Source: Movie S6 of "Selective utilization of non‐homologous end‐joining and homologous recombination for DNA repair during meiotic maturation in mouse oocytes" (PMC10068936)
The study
The authors damage DNA in oocytes from 3-week-old ICR mice with etoposide (ETP, causing double-strand breaks), then let them mature in culture with an inhibitor of homologous recombination (B02) or of non-homologous end-joining (SCR7), and test what each repair pathway does during meiotic maturation.

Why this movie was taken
It is the damaged, uninhibited condition (ETP at the germinal vesicle stage for 30 min, then solvent, DMSO, during maturation), for comparison with undamaged control and ETP + B02 oocytes. Live oocytes were labelled with SiR-DNA (chromosomes) and SiR-tubulin (spindle microtubules), 100 nM each, and filmed on an inverted fluorescence microscope. The paper does not state which display colour is which label. Frame interval, time span and movie scale are not given; the file is very small (76 by 80 pixels).

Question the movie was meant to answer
How do the chromosomes and spindle behave over time during maturation of an oocyte with DNA damage?

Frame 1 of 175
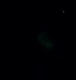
This is a mouse oocyte resuming meiosis with broken DNA and both main repair pathways still available. A fully grown oocyte waits in prophase I with its chromatin inside the germinal vesicle. When CDK1 activity rises, the nuclear envelope breaks down, the bivalents condense, and microtubules from many acentriolar organizing centres build a spindle that becomes bipolar. Once kinetochores are properly attached, the spindle checkpoint normally releases APC/C, separase cleaves arm cohesin, and homologues part into the egg and a small polar body.

Etoposide traps topoisomerase II on cut DNA, leaving double-strand breaks. In earlier work, etoposide-treated mouse oocytes still broke down the nuclear envelope on time, but a dose-dependent share then stayed in meiosis I under the spindle checkpoint (PMC4659839). The movie asks whether chromosomes still congress and segregate when RAD51-dependent recombination and end-joining are not inhibited.

At the start, the visible signal is one compact, bent and unevenly bright mass, nearly all of it in a single label. Its condensed outline fits chromatin, so this is probably SiR-DNA, with spindle tubulin not yet detectable. The undamaged control of this study also opens with a compact chromatin mass and no visible tubulin. There is no clear ring around a nucleolus, two-poled spindle or separated chromosome sets, so the oocyte is probably around nuclear envelope breakdown. At this resolution I cannot tell whether the envelope is still intact.

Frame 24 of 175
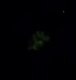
The oocyte is probably passing from nuclear envelope breakdown into early prometaphase I, condensing its bivalents before many microtubules can be detected. The smooth chromatin mass changes shape and orientation early on, with a small clump appearing at one end. A side clump is then seen near the main mass, though I cannot tell whether it is the same one. The chromatin signal roughly doubles from the middle of the interval, and the mass breaks into blunt lobes around a darker centre, with a few intense foci.

The lobes are probably condensed bivalents, or groups of them, and the brightest foci overlapping chromosomes. A second signal, presumably tubulin, first becomes measurable at the end of the interval, mixed in with the lobes. That would fit microtubules starting to assemble around chromatin; in the undamaged control of this study, tubulin also appears only after the chromatin has formed a compact mass.

No plate or clear poles have formed. The side clumps could be uncongressed bivalents or broken fragments, but the control shows small clumps beside its main mass too, so they are not a sign of damage by themselves.

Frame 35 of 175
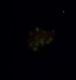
The oocyte is probably well into prometaphase I, as its bivalents separate into compact bodies around a growing microtubule mass. The lobed mass first loosens, the faint second signal grows about fivefold and fills its darker centre, and small bodies detach at the rim. About ten rounded foci then lie around and across that wider core, after a rearrangement late in the interval. A mouse oocyte has 20 bivalents, so some foci are probably clusters, or others lie out of focus.

The discrete bodies are most likely chromatin and the diffuse core tubulin, though SiR-DNA and SiR-tubulin carry the same fluorophore, so their signals may not separate cleanly. In undamaged oocytes, the microtubule ball also carries bivalents to its surface before they congress, and the control of this study passes through the same picture of bright bodies scattered over a diffuse core. The bright foci therefore look more like chromatin than organizing centres.

No plate or poles are visible, and the outlying bodies cannot be called broken fragments.

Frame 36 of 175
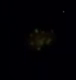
The oocyte remains in prometaphase I, and its bivalents probably still sit mostly around the microtubule ball. Most outlying bodies can be matched from one frame to the next and lie very slightly closer to the centre. The lowest one shifts furthest, sideways beneath the core. An inward shift could reflect early congression as microtubules and kinetochore motors act on the bivalents, but one step this small could also be jitter or a change of focus.

The core becomes broader and smoother. One inner body can no longer be distinguished from it, and the two bodies at one flank blur into an elongated pair. These bivalents may have moved over one another or out of the focal plane, so this is not evidence that chromosomes fused or broken ends joined. The balance of signals in the core also shifts, but a single frame cannot show that microtubules have grown.

The oocyte still has no metaphase plate or visible spindle poles.

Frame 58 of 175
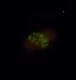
The oocyte turns its microtubule ball into a bipolar spindle and gathers its bivalents near the equator, so it is probably in late prometaphase I. The scattered bodies draw into a ragged band early in the interval, while the diffuse signal comes to lie on either side. This arrangement strengthens the reading of bodies as chromatin and diffuse signal as tubulin. In undamaged mouse oocytes, motors such as kinesin-5 sort the microtubules into two poles, while kinetochore and chromosome-arm forces bring bivalents to the equator.

One outlying body lingers beside the spindle, then is no longer distinguishable. It may have joined the band or left focus, so it cannot be called a broken fragment.

The band is narrowest about two-thirds of the way through, then loosens step by step into an arch of a dozen or more bodies. It also turns steadily relative to the spindle, from nearly square to its axis to clearly oblique, while the spindle itself holds its direction and lengthens. The plate may therefore be tilting, with bivalents spreading toward the spindle halves. No gap divides them into two sets, so anaphase is not evident. Congression with damaged DNA does not show that the breaks were repaired.

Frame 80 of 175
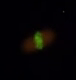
The oocyte completes congression and reaches a metaphase I-like state, with its bivalents packed into one plate between two spindle halves. The loose arch first gathers into a ragged, slanting cluster, and a few bodies still protrude toward the spindle halves or beyond its edge. Most of the tightening comes late, when the cluster becomes a block and then a narrow bar. In undamaged mouse oocytes, bivalents reach this state through repeated correction of kinetochore attachments, with Aurora kinases releasing faulty ones; that is probably happening here.

Tubulin now forms two compact, blunt-ended masses flanking the chromatin, as expected for a barrel-shaped acentriolar spindle. The plate lies somewhat oblique to the spindle axis and widens again at the end. Tilt or bivalent oscillation could explain this, and without a gap it is not anaphase.

No separate chromatin body remains visible, so breaks have not prevented gross alignment. Small fragments could be missed, and neither repair nor checkpoint silencing is shown.

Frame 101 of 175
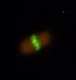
The oocyte holds its bivalents at the equator of metaphase I while still adjusting the plate. The chromatin breathes rather than tightening steadily: it narrows, thickens, then forms a wedge before ending as a thin bar more nearly square to the spindle axis. Bright foci along it are probably overlapping bivalents. In undamaged mouse oocytes, bivalents oscillate like this as opposing kinetochore fibres pull on homologues still linked by chiasmata and arm cohesin. No gap opens between them, so separase has probably not yet cut that cohesin.

Tubulin signal strengthens, especially in one half, which could mean denser microtubules, more dye uptake or better focus. The spindle and plate drift gradually together along the spindle axis. This could be early actin-driven migration toward the cortex, but the cortex is unseen and the whole oocyte could have moved.

A damage-linked checkpoint could be holding the oocyte here, yet normal metaphase I would look alike, and without a time scale I cannot call this a delay.

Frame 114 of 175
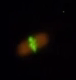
The oocyte remains in metaphase I, with its bivalents balanced between two spindle halves that barely change in length. The plate first bends and bulges, then narrows into its smoothest bar so far and holds that form for several frames. This probably reflects more even tension across the bivalents, but a brief side-on view would look the same.

At the end the plate broadens, and a fainter strip of chromatin appears along one face, merging with the main bar lower down. It could be a few bivalents oscillating, a tilted plate or the first loosening of homologues. Without a clear gap or spindle elongation, cohesin cleavage and anaphase cannot be inferred.

The whole spindle continues to drift along its axis with the plate, which strengthens the case for directed migration, although movement of the whole oocyte remains possible. Tubulin signal evens out between the halves, making the earlier imbalance more likely a passing focus effect than a lasting asymmetry.

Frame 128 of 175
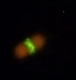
The oocyte is still in metaphase I, correcting bivalent positions at the equator. The faint strip that had lain along one plate face is absorbed into a thicker bar, so it was more likely a tilt or a few oscillating bivalents than homologues beginning to part.

A small, dim chromatin body then hangs just off one end of the plate for several frames before it can no longer be told from the bar. It could be a peripheral bivalent realigning or leaving focus; a fragment lacking a kinetochore would probably not be pulled back so readily, but this blurred event cannot exclude one. Late on, the opposite end splays into two small knobs and the plate bends, which fits uneven pulling on individual bivalents. No gap crosses the plate, so anaphase is still not evident.

The tubulin masses become rounder and slightly brighter without clear spindle elongation, perhaps through pole focusing or a focal change. Spindle and plate continue drifting together along the axis, with a slight turn.

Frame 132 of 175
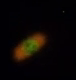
The oocyte has probably begun anaphase I, since its compact metaphase plate abruptly gives way to dispersed chromatin. The plate barely changes at first. By the end, dim chromatin spreads along the spindle axis, with darker patches on either side of a central remnant and faint signal reaching toward both poles. APC/C activation would let separase cut arm cohesin, so kinetochore fibres could pull homologues apart. The undamaged control of this study loses its plate just as suddenly, between two consecutive images.

The spindle becomes about 15% longer and broader at its middle, and tubulin signal strengthens and extends around the chromatin, as expected if it is remodelling for anaphase. In undamaged mouse oocytes the spindle likewise lengthens as chromosomes first start poleward (PMC6168559). Its axis stays roughly in the same plane, so simple tilting explains the broad chromatin poorly, though a focus change or scattering of bivalents remains possible.

Two distinct sets are not yet resolved, whereas the control's first anaphase image already shows two parting bands. The central chromatin could be homologues just parting, laggards or bridges from broken DNA. If this is anaphase, any damage-linked checkpoint hold has been overcome or satisfied, which does not show that the breaks were repaired.

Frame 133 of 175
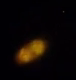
The oocyte has almost certainly entered anaphase I, moving its homologues apart as two chromatin-rich masses between two consecutive images. The dispersed chromatin of the previous frame no longer fills the equator; it now overlaps tubulin in each spindle half, while mainly tubulin spans the middle, and the sets lie almost twice as far apart as the chromatin did. This strongly supports separase cleavage of arm cohesin. The central remnant was therefore more likely homologues just parting than lasting laggards, although thin bridges or small fragments would be lost in this blur.

The spindle does not lengthen and is back to about its metaphase length, so the chromosomes probably moved mainly by shortening kinetochore fibres (anaphase A), with tilt also able to hide elongation. Tubulin signal rises by more than a quarter, as it also does at this step in the undamaged control, probably as falling CDK1 activity stabilizes microtubules. The whole spindle also shifts sideways by about a sixth of its length. That runs across its axis, so it looks more like the oocyte rolling or changing shape than a pole being driven into the cortex.

Chromatin looks stronger and broader in one half than the other. A focal difference could explain this, so unequal segregation cannot be inferred. Despite etoposide damage, the oocyte can apparently pass any checkpoint hold and separate the bulk of its homologues, but that leaves repair unproven. No polar body is visible yet.

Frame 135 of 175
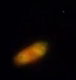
The oocyte has moved further into anaphase I, driving its homologue sets poleward within the spindle while microtubules fill the space between them. The sets now lie about half as far apart again as they did two frames earlier, yet the spindle itself is hardly longer and only slightly narrower. Chromosome movement inside a spindle of constant length again favours kinetochore-fibre shortening (anaphase A) over pole separation. Dim tubulin still extends beyond each set, so neither has reached the spindle end.

Tubulin signal keeps rising and becomes strongest between the sets. In undamaged oocytes, falling CDK1 activity lets cross-linkers such as PRC1 and kinesins bundle antiparallel microtubules into a central spindle, which later helps position the polar-body furrow; that is probably starting here.

One set still carries less distinct chromatin signal than the other, but overlying tubulin and focus make the two amounts impossible to compare, so unequal segregation cannot be inferred. No lagging chromatin mass stands out, but bridges or small fragments could be hidden by tubulin and blur. Cytokinesis is not yet evident.

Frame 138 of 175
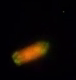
The oocyte moves its homologue sets to the extreme ends of the spindle, so it is probably in late anaphase I. The chromatin sets move nearly half as far apart again, while overall spindle length grows only slightly. The dim tubulin beyond one set is largely lost, leaving chromatin as the outermost signal. Shortening of kinetochore fibres up to the poles (anaphase A) explains this better than pole separation, so anaphase B is at most a small contribution. The undamaged control of this study reaches the same arrangement, with chromatin caps on a tubulin barrel, equally soon after its plate is lost.

Tubulin brightens across the broad middle, strengthening the case for a central spindle of bundled microtubules. Its waist is not pinched, so cytokinesis is still not evident.

One set now forms a crisp, curved cap with brighter patches, probably clustered chromosomes; the other is fainter, perhaps from focus. No chromatin mass lags between them, although thin bridges or small fragments could still be hidden.

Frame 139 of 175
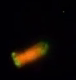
The oocyte is still in late anaphase I, packing one homologue set into a flatter plate while the microtubules between the sets draw into a tighter bundle. The chromatin that formed a curved, hollow-looking cap is now a brighter, nearly straight bar across the spindle end. Its chromosomes have probably drawn level as kinetochore fibres finish shortening, although a slight tilt or better focus could also sharpen it. The opposite set stays fainter and blurred.

The sets move no measurably farther apart, so poleward movement has probably slowed, and this step gives no support for further pole separation. Tubulin becomes narrower and brighter, especially toward the sharper set, whose chromatin now projects beyond its flank. This fits antiparallel microtubules compacting into a central spindle. The narrowing is broad rather than a local pinch, so a furrow cannot be inferred.

No chromatin mass lags between the sets, but fine bridges or small fragments could still be hidden.

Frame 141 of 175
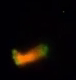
The oocyte may be starting to cleave off its polar body, because its central spindle now bends and is indented on one side. Tubulin retracts along one flank near the sharper homologue set, while the opposite flank stays smooth. This is the first local indentation, unlike the broad narrowing before. In undamaged mouse oocytes, central-spindle signals activate RhoA, and an actomyosin ring pinches the cortex close to the outer chromosome set. An ingressing furrow could press on the microtubules from one side first, but spindle buckling or rotation could look similar, and the membrane is unlabelled. The undamaged control of this study also curves its tubulin barrel to one side after anaphase, so the bend need not reflect DNA damage.

Tubulin becomes brightest beside the indentation, probably as bundled microtubules compact there, while its total signal falls for the first time since anaphase began. The sets stay about equally far apart but the axis turns slightly, so poleward movement has probably largely finished. The sharper chromatin bar becomes dimmer and less crisp, which could be tilt or focus rather than decondensation. No chromatin mass visibly blocks the midzone, although fine bridges remain possible.

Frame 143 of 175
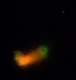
The oocyte's anaphase spindle now shortens in projection, mainly at one end. The formerly sharper homologue set moves inward toward the side indentation, while the opposite set and the indentation itself stay nearly in place. Real shortening could come from the central spindle compacting, or from the cortex pushing that set inward as a polar body forms. The same set also dims, loses its crisp bar shape and overlaps tubulin more, so that end tilting out of the focal plane explains the change at least as well. It is not evidence of decondensation or of homologues rejoining.

The persisting indentation makes passing flicker less likely and keeps a one-sided furrow possible, but the opposite flank is still not pinched and cytokinesis remains unproven. Tubulin stays concentrated between the indentation and the nearer set, while it fades toward the other set, perhaps as microtubules there disassemble or leave focus. No separate lagging chromatin mass is visible, although tubulin could hide fine bridges.

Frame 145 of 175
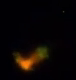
The oocyte's anaphase spindle bends sharply, and its midzone tubulin gathers into a compact wedge close to the formerly sharper homologue set. The indentation opens into a wide hollow while the wedge bulges out on the opposite flank, so the spindle now looks folded rather than pinched from both sides. Buckling, rotation or a furrow pressing from one side could all do this. The undamaged control of this study folds into the same bent shape just before it resolves into two separate tubulin bodies, so the fold is probably part of forming the polar body rather than a sign of damage.

The tubulin linking the wedge to the far set grows dimmer, which fits central-spindle microtubules compacting near one end while others disassemble, as can precede midbody formation; a focal shift could also contribute.

The nearer set slants more and overlaps the wedge's edge, suggesting that it is turning. The far set becomes broader and more diffuse, probably through tilt rather than decondensation. Both sets remain apart, with no visible chromatin bridge, and polar-body separation is still unproven.

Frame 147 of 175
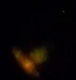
The oocyte appears to be dividing its microtubules between the two homologue sets. Bright tubulin realigns into a slanting band running past the nearer set, dimmer and longer than the wedge, while diffuse tubulin now spreads over the far set. The link between them is much weaker but not cut, since tubulin signal dips there without falling to background, and the tubulin around the far set does not decline. Central-spindle microtubules may be disassembling near the far set while new ones form there, or the spindle may have rotated. In the undamaged control of this study, the folded spindle likewise resolves into two tubulin bodies, one for each set.

In undamaged mouse oocytes, the retained set soon organizes a meiosis II spindle. The far set has no plate yet, and neither does the band, so that stage is not shown.

The far set becomes a broad mass and lies much closer in projection, favouring rotation or folding over further separation. A faint patch at the band's free end, barely hinted at before, could be displaced chromatin, a fragment or stray signal. Polar-body separation remains unproven.

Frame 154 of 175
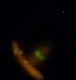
The oocyte builds a new small spindle around the far homologue set, which may be entering a meiosis II-like arrangement. Over the first few images this set resolves from a diffuse mass into a short plate of clustered foci, with faint tubulin on both sides, then stays nearly stable. In undamaged mouse oocytes, CDK1 reactivation without a nuclear interphase lets chromosomes rapidly rebuild a bipolar spindle, and the control of this study also forms a plate with flanking tubulin soon after its spindle folds. Tubulin continues from the plate's inner face to the brighter band, so this spindle stands roughly square to it.

The brighter band becomes a longer, thinner crescent bearing scattered chromatin: two foci near one end and one partway along. In the control, the set without a plate likewise stays as chromatin scattered through a bright tubulin mass, and in the B02 movies, where the egg's cytoplasm is faintly visible, the bright tubulin mass moves outside the egg. The crescent is therefore probably the polar-body set with remnant anaphase microtubules, flattened against the egg. Its foci cannot be called broken fragments. Without membranes here, I cannot tell whether the polar body has fully separated.

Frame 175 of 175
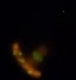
The oocyte settles into two lasting structures: a compact chromatin plate with faint tubulin on both faces, and a tubulin crescent bearing scattered chromatin. The plate's persistence supports a metaphase II-like spindle, with no split that would suggest anaphase II. Unfertilized mouse eggs normally hold this state because EMI2 restrains APC/C. The plate gradually broadens and evens out, probably through slow rotation or loosening, whereas the undamaged control's plate tightens into a thin bar. The plate also stays nearly parallel to the crescent, so its spindle points at it. Arrested mouse eggs usually hold this spindle parallel to the cortex (PMC8448345), and the control's lies alongside its polar body. Viewing angle, timing or damage could explain both differences.

The crescent shortens slightly and curves more at one end. Its original foci persist, making stray signal unlikely; the middle one broadens, and another emerges near the opposite end. The crescent is probably the polar-body set on remnant microtubules, because the control ends with the same pair of structures, a plate beside a bright tubulin mass with scattered chromatin. Scattering alone is therefore not a sign of damage.

This damaged oocyte apparently aligned and separated most of its chromatin. Whether any focus is a fragment from an unrepaired break, and whether the polar body was fully cut off, remains unresolved.

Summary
A mouse oocyte builds a spindle without centrosomes, lines up its bivalents, and then cuts arm cohesin so that homologues part between egg and polar body. This etoposide-damaged oocyte, with repair uninhibited, began with one compact chromatin mass and no detectable spindle tubulin (frame 1). Tubulin became measurable at about frame 24. By frame 35 chromatin bodies lay around and across a tubulin ball, and by frame 58 they had gathered between two spindle halves. A compact plate formed by frame 80 and kept adjusting until about frame 128, while spindle and plate drifted about a third of a spindle length along the spindle axis. At frame 132 the chromatin dispersed and the spindle lengthened by about 15%; the chromatin formed two masses at 133 and reached the spindle ends by 138, in a spindle that then hardly changed length. Tubulin signal roughly doubled over anaphase, then the spindle became indented on one side (141), folded (145) and divided its tubulin between the two sets (147). From 154 to 175, one set held a plate with faint flanking tubulin, probably metaphase II-like, beside a tubulin crescent carrying scattered chromatin, probably the polar-body set. Real times are unknown, and many frames repeat the one before.

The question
The movie largely answers how this oocyte behaves. Its damaged chromosomes congressed, aligned on a bipolar spindle and separated into two main sets (frames 58, 80, 133 and 138), so damage did not permanently block anaphase I. The undamaged control movie follows the same order, including the fold after anaphase and the final pair of plate and tubulin-rich mass. Its plate is lost at frame 143, so if the two clips share a frame interval, this damaged oocyte was not slower. Both oocytes given etoposide and B02 also entered anaphase I, but ended with more irregular chromatin and tubulin. No obvious lagging mass appeared here, but fine bridges and small fragments could be missed. The frames cannot show whether breaks were repaired or whether the polar body was fully cut off, and one or two oocytes per condition cannot establish an effect of damage or of homologous recombination.

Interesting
1. The final plate is broad and its spindle points at the tubulin crescent, whereas the control ends with a thin plate whose spindle lies alongside its polar body (154 to 175). Slower meiosis II assembly, a failure to settle parallel to the cortex, or only the viewing angle could explain this. The difference between these two movies is clear; its cause is not. Three-dimensional imaging with a membrane label, kinetochore staining and γH2AX in many eggs would test it.

2. Midzone tubulin indents and folds on one side (141 to 145) rather than narrowing evenly, and the undamaged control does the same. The fold therefore probably belongs to normal polar-body formation, through a one-sided furrow, rotation or buckling. I am fairly sure of the shape change, not of its mechanism. Membrane and myosin II labels in three dimensions would separate these causes.

3. The plate keeps changing for about 50 frames, yet homologues reach the spindle ends within about six. In other work etoposide holds many oocytes in meiosis I through the spindle checkpoint (PMC4659839), but the control's plate lasts as long, so nothing here suggests a prolonged hold. The damage may have been below the checkpoint's threshold, or repaired, or tolerated. Timed imaging with securin-GFP and γH2AX over a range of etoposide doses would distinguish these.

